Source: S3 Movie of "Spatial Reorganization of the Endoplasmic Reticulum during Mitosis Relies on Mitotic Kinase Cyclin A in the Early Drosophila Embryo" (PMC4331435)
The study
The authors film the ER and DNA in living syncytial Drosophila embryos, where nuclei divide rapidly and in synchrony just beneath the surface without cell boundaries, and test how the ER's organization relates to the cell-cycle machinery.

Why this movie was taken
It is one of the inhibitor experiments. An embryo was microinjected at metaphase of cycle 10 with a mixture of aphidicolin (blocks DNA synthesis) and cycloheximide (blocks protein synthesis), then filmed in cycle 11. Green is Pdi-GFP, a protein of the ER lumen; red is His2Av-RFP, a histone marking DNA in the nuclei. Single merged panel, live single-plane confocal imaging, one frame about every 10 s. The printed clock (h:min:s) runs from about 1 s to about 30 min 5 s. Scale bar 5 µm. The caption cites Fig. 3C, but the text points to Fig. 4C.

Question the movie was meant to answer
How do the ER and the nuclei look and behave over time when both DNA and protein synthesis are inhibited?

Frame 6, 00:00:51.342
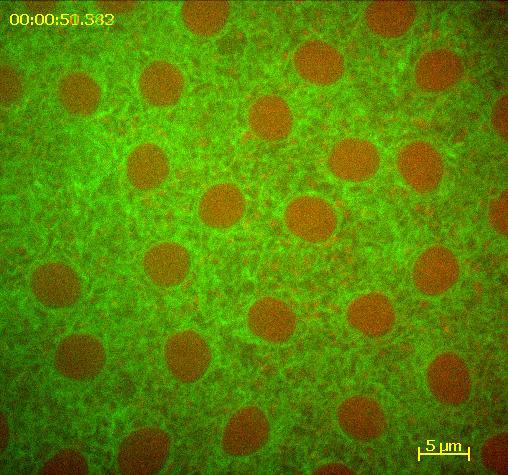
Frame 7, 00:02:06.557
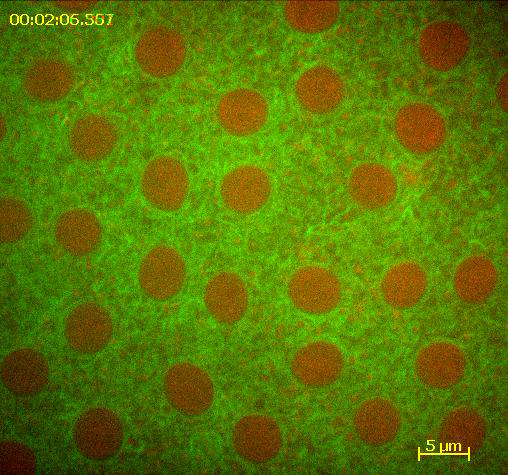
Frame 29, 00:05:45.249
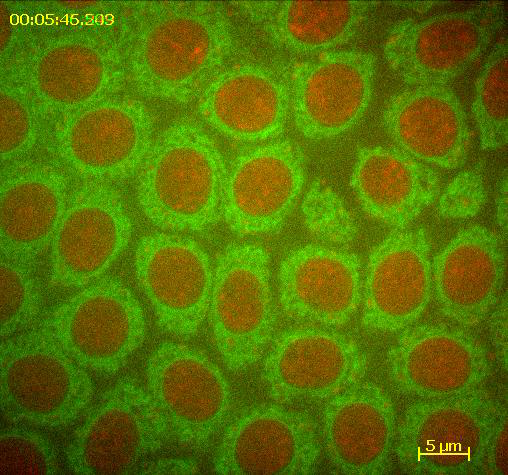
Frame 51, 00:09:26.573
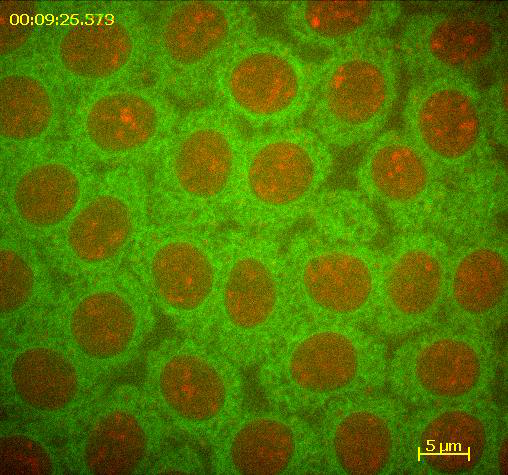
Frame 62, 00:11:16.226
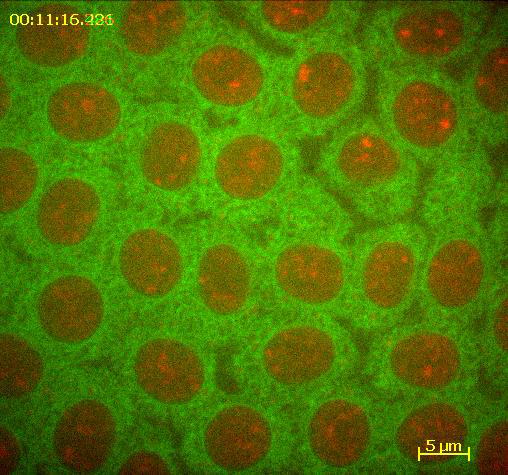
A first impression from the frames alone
ER packs into discrete units with no nucleus in the plane, beside the smallest nucleus of the layer. Seen: as collars form (about frames 20-30), two compact Pdi-GFP islands with no His2Av body separate from their surroundings like the nucleated units, one on each side of an unusually small nucleus. They later broaden and merge, and no nucleus rises into this patch even when the layer shifts and spreads. Inference: a cytoplasmic organizer, probably a centrosome aster, can partition ER without a nucleus. The grouping with a small nucleus suggests a local accident, such as nuclei that failed mitosis 10 or sank after drug injection and left centrosomes behind. Established: centrosomes can separate from nuclei and remain cortical in fly embryos. Alternative: these are tops of buds whose nuclei lie deeper.

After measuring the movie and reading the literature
Two ER patches form without visible nuclei
In one drug-arrested fly embryo, two patches of endoplasmic reticulum pull together like their nucleated neighbours although no nucleus is seen in the imaged plane; centrosomes left behind by lost nuclei, already known to do this in fly embryos, are the likely but untested cause.

What cannot be tested comes first. This movie has one plane and no centrosome label, and a break at frames 6-7 hides how the patch arose. The cause of what follows is therefore inferred, from two islands in one embryo.

As ER draws in around each nucleus and clear zones open, two patches at right of centre do the same with no nucleus in view. They separate in step with about 31 nucleated neighbours and hold green well above the clear zone (163/122 and about 143/97). Once bleed-through and background are removed, their red is indistinguishable from other cytoplasm, while nuclei stand some 44-52 counts above it. They last more than 20 frames, broaden and dissolve by frame 85. Followed to the end of the movie, the two positions gain no nucleus, and no nucleus newly appears in the interior of the field.

The patch lacked nuclei beforehand. At frame 8 the field's two largest gaps already lie there. Only the right gap is clearly abnormal, at 1.04 spacings; the left, at 0.93, barely exceeds the wild-type maximum of 0.91.

The nucleus between the islands is not a stably small one. It shrinks to 0.74 of the median at frame 17 but ends at 1.06, and it was probably cut off its equator. The patch may thus lie deeper, which supports the main rival: bud tops over hidden nuclei, about 0.3. Against that rival, no nucleus showed there before the clear zones opened or in the twenty-odd minutes afterwards.

I favour free centrosomes left by lost nuclei, at about 0.6. The idea is not new. Smyth and colleagues showed, with microtubules labelled, that fallout in wild-type embryos leaves two cortical asters that organize ER without a nucleus, and blocking DNA replication is known to uncouple centrosomes from nuclei. The islands' wide separation, nearly two nuclear spacings, counts against a simple pair from one lost nucleus. What is left as new is the drug-arrested interphase setting.

The source paper prints this patch in Fig. 4C without comment. S1 Fig, from another embryo under the same drugs, shows no evident island but has four time points, a small field and no centrosome marker; S5 Fig and Fig. 8 show the arrest after this stage. Among five other movies there is no clear repeat: wild type lacks islands, S4 is ambiguous, the rest do not show the stage. A z-stack with centrosome and microtubule markers would settle it. The islands are real; their importance is modest.

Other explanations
(1) Tops of buds over deeper, attached nuclei: about 0.3. For: single plane; the nucleus between the islands is probably off-equator at the same time; S4 suggests such caps. Against: no nucleus in the patch at frames 8-16, before clear zones open, none newly appearing through frame 175, and no red excess. Confocal sectioning means absence of red cannot exclude a deep nucleus.
(2) Passive remainder: ER in a large gap outlined by contracting neighbours or furrows, without an organizer: about 0.08. For: islands lie in the largest gaps. Against: compact, dense, with clear zones around them, timed like real units.
(3) Imaging artefact: below 0.02. The islands change continuously over more than 20 frames and are in the published Fig. 4C.

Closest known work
PMC4554919 (Smyth et al. 2015, opened passages): closest. Same: live syncytial Drosophila embryo, ER marker; after nuclear fallout two free cortical centrosomes organize ER with no nucleus. Different: wild type, Rtnl1-GFP plus tubulin, shown from entry into the next mitosis to metaphase; here Pdi-GFP, APH+CHX, interphase collar stage, no centrosome label. Left as new: only that discrete nucleus-free ER units appear in drug-arrested interphase.
PMC5419478 (review, opened passages): inhibiting DNA replication uncouples centrosomes from nuclei; centrosomes without nuclei trigger pole cells. No ER in those passages.
PMC2120918 (Debec et al. 1996, free centrosomes in normal and aphidicolin-treated embryos): tried, not in the open collection; known only from the citation in a check. It could narrow the novelty further.
PMC10911390 (opened passages): nucleus-independent asters in gnu explants; "endoplasmic" gave no passage.
PMC10690056 (opened passages): no matching case.
PMC9910410 (abstract opening only): free asters in D. ananassae.

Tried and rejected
Registering frames 6 and 7 to find the ancestors of the patch: several unrelated shifts fit equally well with 5-8 nuclei. Deep-nucleus haze: no red residual above cytoplasm after removing green and background, but this cannot exclude a deep nucleus, and I have no depth-calibrated positive control. S4 as a clean repeat: rejected for folded envelopes, faint red and edge curvature. An intrinsically small nucleus: rejected by later size. A strongly abnormal left gap: rejected, wild type reaches 0.91 against 0.93. An evident centrosome pair from one lost nucleus: not supported by the 137 px separation.

